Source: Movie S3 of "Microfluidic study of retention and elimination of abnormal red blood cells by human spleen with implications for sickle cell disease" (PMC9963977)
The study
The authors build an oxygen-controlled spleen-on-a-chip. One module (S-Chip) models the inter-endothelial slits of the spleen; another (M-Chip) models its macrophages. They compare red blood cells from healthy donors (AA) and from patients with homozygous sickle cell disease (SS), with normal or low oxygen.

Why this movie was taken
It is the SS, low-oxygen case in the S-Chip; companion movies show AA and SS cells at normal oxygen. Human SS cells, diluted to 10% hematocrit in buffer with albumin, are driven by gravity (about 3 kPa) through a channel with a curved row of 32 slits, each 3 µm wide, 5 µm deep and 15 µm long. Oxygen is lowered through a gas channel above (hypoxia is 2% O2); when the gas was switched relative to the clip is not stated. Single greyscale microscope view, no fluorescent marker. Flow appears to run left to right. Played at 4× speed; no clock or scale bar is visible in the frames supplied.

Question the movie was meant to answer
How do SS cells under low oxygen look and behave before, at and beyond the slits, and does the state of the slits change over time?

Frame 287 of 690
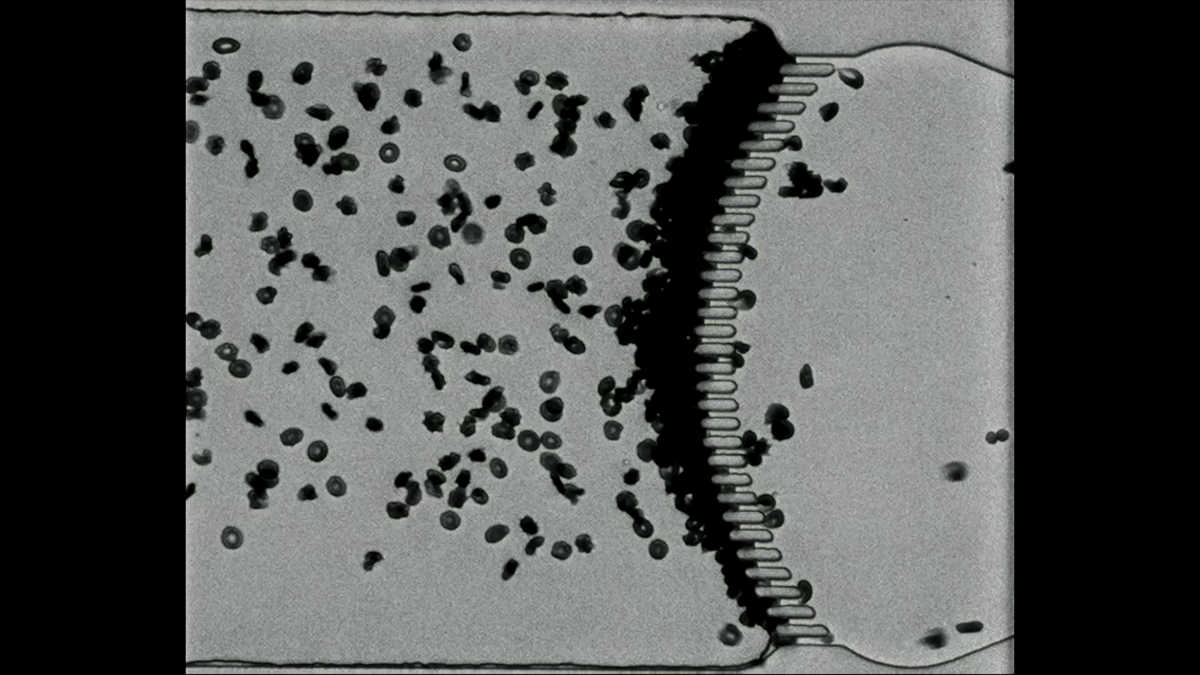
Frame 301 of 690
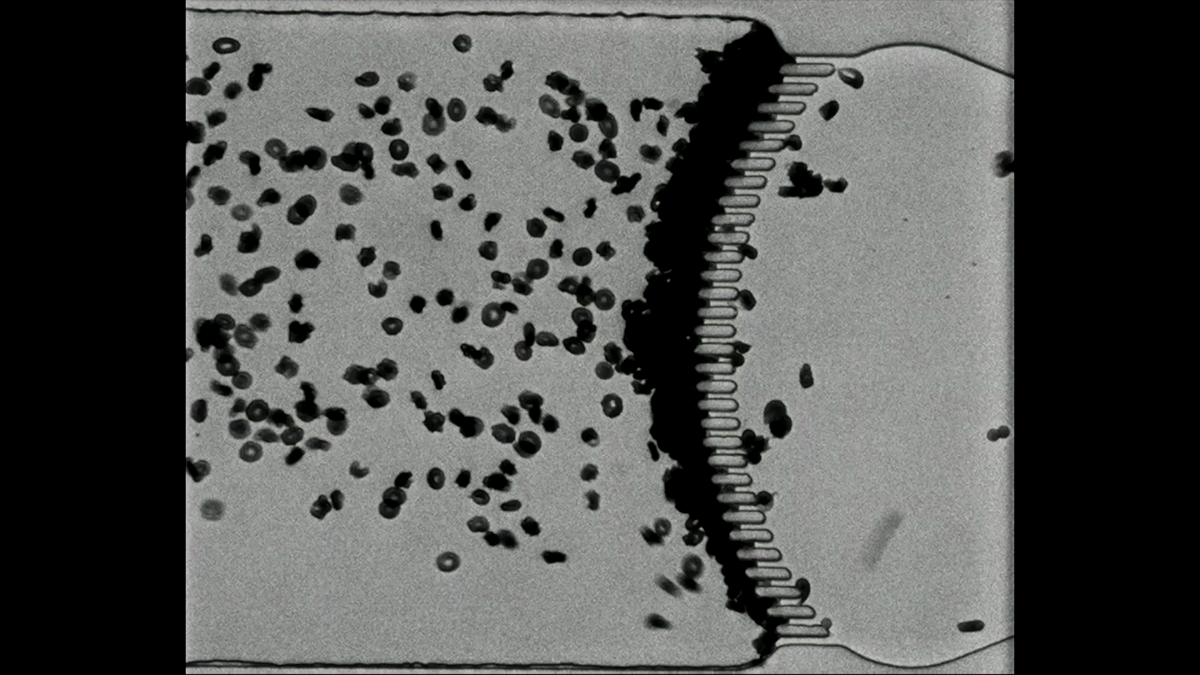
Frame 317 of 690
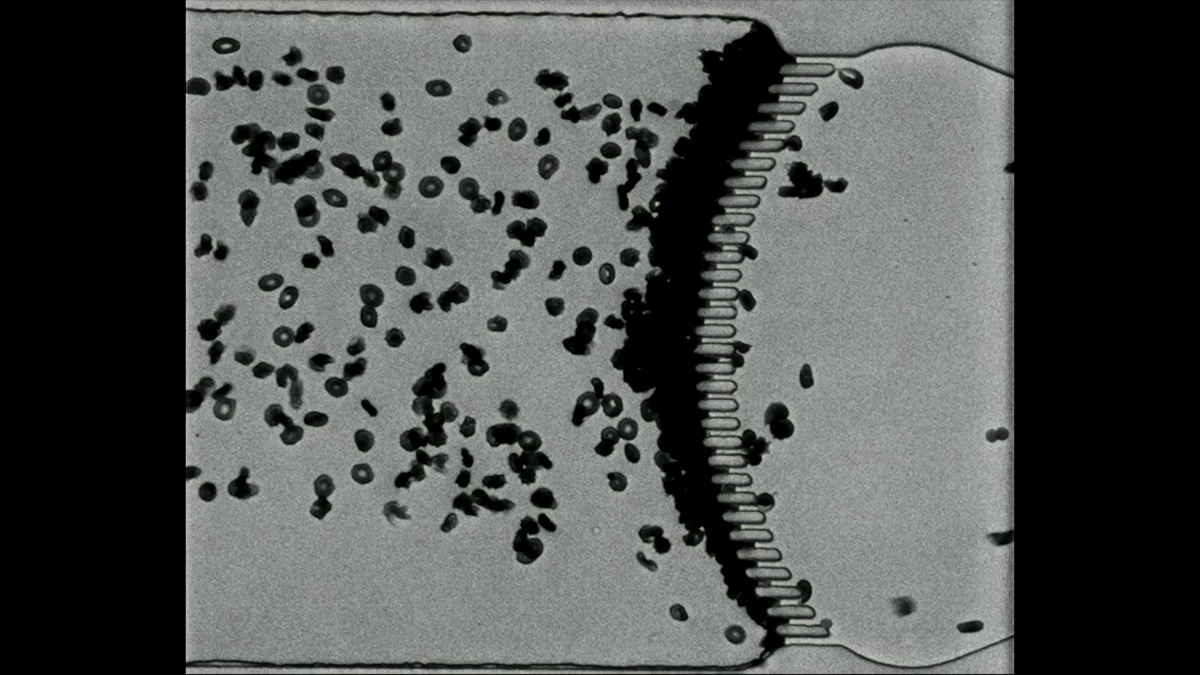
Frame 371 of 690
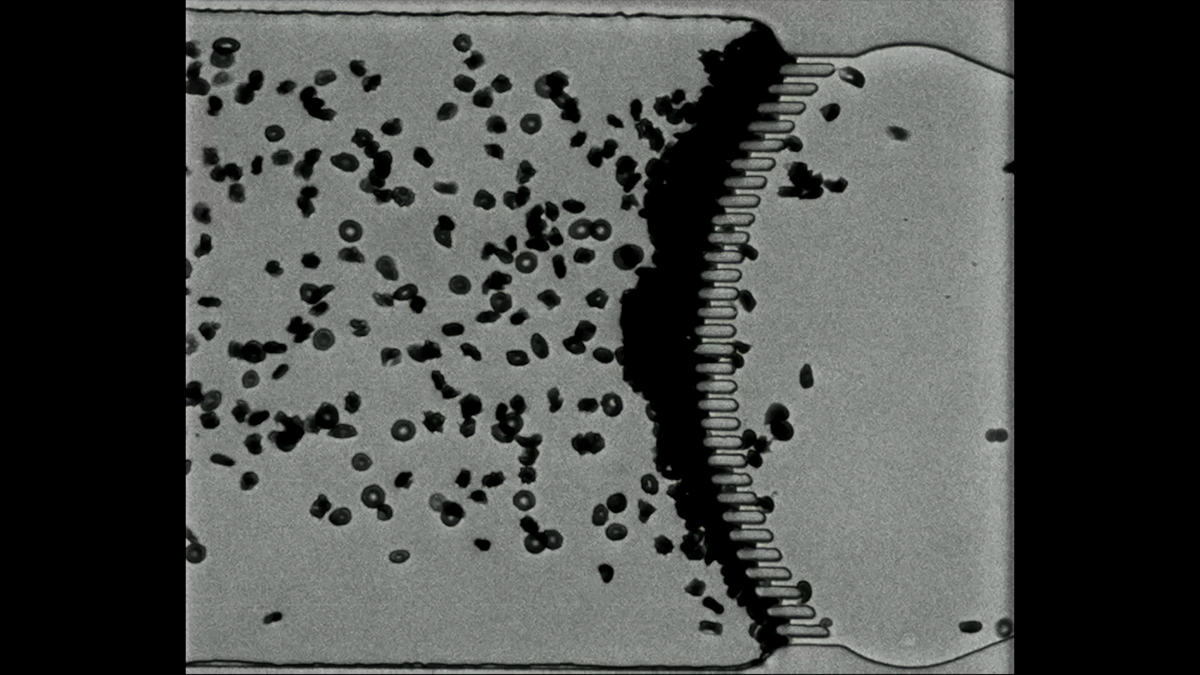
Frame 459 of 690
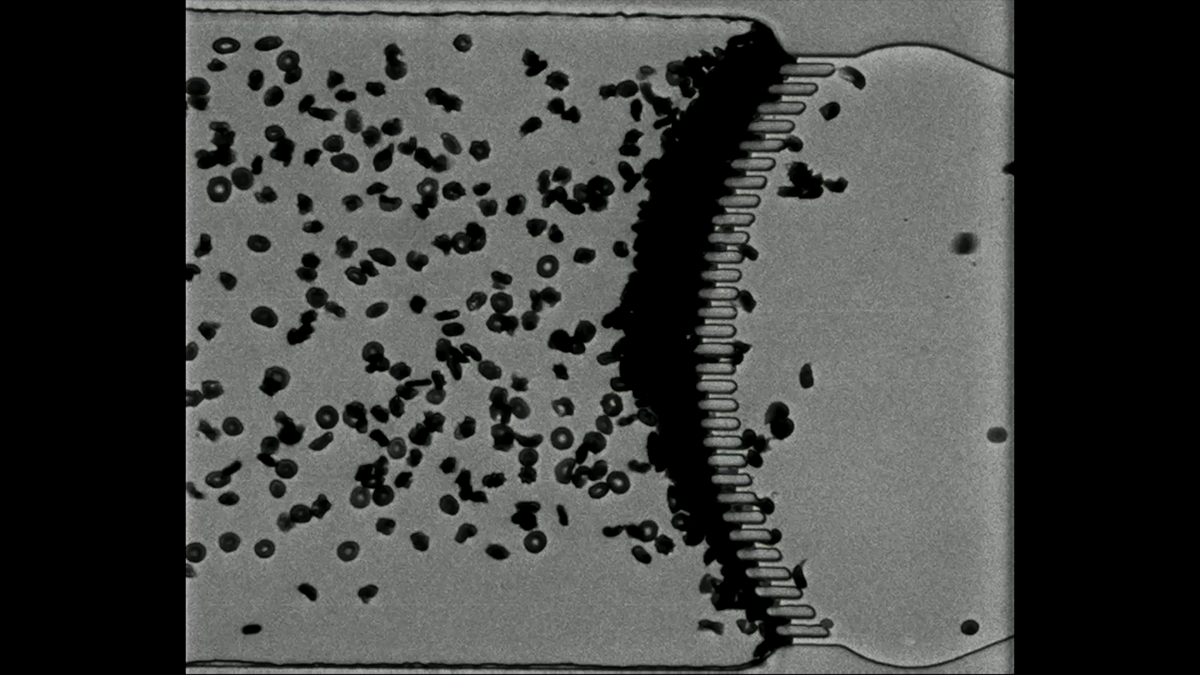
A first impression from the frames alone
Attached cells round up and then fade in place, as if losing haemoglobin. Seen: the mid-row exit cell turns angular, rounds up and nearly vanishes by about frame 650. The far-downstream body becomes one round outline and then pales. The rod near the lower outlet shortens, becomes round and lightens after 557. Nearby pillars stay sharp, and other attached bodies, including the small one in the open downstream area, stay dark. Established: sickled red cells are fragile, and absorbance here comes largely from haemoglobin. Inference: swelling or sphering followed by membrane failure, which would be haemolysis after filtration. The background describes retention and passage, not lysis in the slit module.

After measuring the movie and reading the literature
Some sickle cells round up, then fade away
In one recording of a chip that imitates the spleen's narrow slits, three of eleven followed objects stuck on the far side became round and then lost much of their darkness without moving, as red cells do when their haemoglobin leaks out; why this happened was not tested.

Red cells that burst lose haemoglobin and become almost invisible in transmitted light. The first reader suspected this for three bodies stuck beyond the slits in Movie S3. The fading is real; the mechanism was not tested, and no dye, haemoglobin-band image or focus series exists.

Of 11 downstream objects chosen only because they were dark and still at frames 459-497, three faded gradually, one vanished in a single step and seven stayed dark. Of 62 upstream objects chosen the same way, none faded; one flagged case was a pair losing a neighbour. This replaces my earlier survey, which was biased because it required cells to stay dark.

The rod near the outlet shortens to a circle by 505, stays dark to 549, then falls from 0.86 to 0.60 in scaled contrast. The mid-row cell falls from 0.95 to 0.15, starting about 505. The far body merges two lobes and falls from 0.73 to 0.14. Measurements against a simple reading: the picture brightens at 557, every attached cell dips there, and all three fading bodies partly darken again during 571-601. Display scaling therefore distorts the time course, but controls end near their starting values. The rod's edge stays steep while it pales, unlike blur.

Movie S4 shows the same field later. At the rod's site a faint disc persists for most of that movie. At the mid site there is barely a trace, and at the far site nothing, so a lasting ghost is clear for one of three. A fourth cell rounds as oxygen returns and pales late; its rounding could be unsickling.

I conclude that the rod and mid-row cell probably lysed in place (about 75%); the far body, always pale, is less certain (about 55%). 'Swelling' is not supported, because projected area falls and volume is not measurable.

The cause is open. Light or low oxygen alone should have affected upstream cells too. Slit damage would fit, and one cell kept a tail in its slit, but stored blood, surface contact or a fragile subset getting through fit as well. In S1 and S2 no fading was found, but only three to five objects could be followed per window; the one flagged in S2 had moved, not faded. That is too few to claim that it needs low oxygen or sickle cells.

The paper does not report this: its S-Chip text, Fig. 2 and Fig. S3 show stiffness, sickling and blockage. Repeated slit passage is already known to make red cells spherical and raise bulk haemolysis (PMC9284186). What is left as new is the single-cell sequence in SS cells, in one field.

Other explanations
1. Focus change or lifting off (about 7%). For: common dip at 557-587; two of three sites show little or nothing in S4. Against: mid and far began fading before the dip, the rod's edge stays steep, controls recover, a disc remains at the rod's site.
2. Display or exposure alone (under 3%). For: brightness jumps and parallel rises at 571-601. Against: 7 of 11 downstream and 61 of 62 upstream objects keep at least 70% of contrast.
3. Unsickling to an optically thinner cell (about 5%). For: the 'open' cell rounds with reoxygenation in S4. Against: the rod rounded in the low-oxygen clip, and a sphere is not thinner.
4. Fragments or vesicles rather than whole cells (about 10%, mainly the far body). Against for rod and mid-row cell: they began cell-sized and dark.
CAUSES WITHIN LYSIS, all untested: slit damage; fragile cells in blood stored up to 5 days; contact with the surface; light. Light or low oxygen alone is disfavoured by 0 of 62 upstream. Upstream and downstream also differ in flow and in which cells got through, so the contrast does not isolate slit passage.

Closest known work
Nearest opened: PMC9284186 (passages). Red cells cycled through 0.85 µm slits become spherical, lose volume, shed vesicles and show more haemolysis with more crossings. Same: slit stress, sphering, haemolysis. Differs: bulk haemolysis after many crossings, no sickle cells or low oxygen in the passages read. Left as new: single SS cells rounding and then fading in place beyond a slit row, in one field.
PMC5835498 (passages): deoxygenated SS cells lyse over tens of minutes in isosmotic sucrose; bulk, no slits.
Abstract only: PMC6190292 (cells held in a constriction shorten and darken); PMC8155063 (large membrane particles in sickle plasma); PMC10752522 (sickle cells and splenic macrophages).

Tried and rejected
- A check's stationary-object survey, upstream and in S1/S2, chose objects partly for staying dark late. Withdrawn as evidence of no fading and replaced by a check.
- Flagged upstream object (299,333): a pair losing its neighbour.
- Flagged S2 object (690,524): moved, did not fade.
- Far-body areas after 527 are unreliable because the mask takes in the channel edge.
- In a check the mask is fixed, so a shift can mimic fading, and a passing cell could hide it.
- Small pale spheres at slit exits were not counted: their dark stage was not followed.
- Pale upstream cells at 587-607 were not tracked; they appear in different places between frames.
- Segmentation runs 11 and 15 failed in part. No p value: the finding was chosen after viewing.

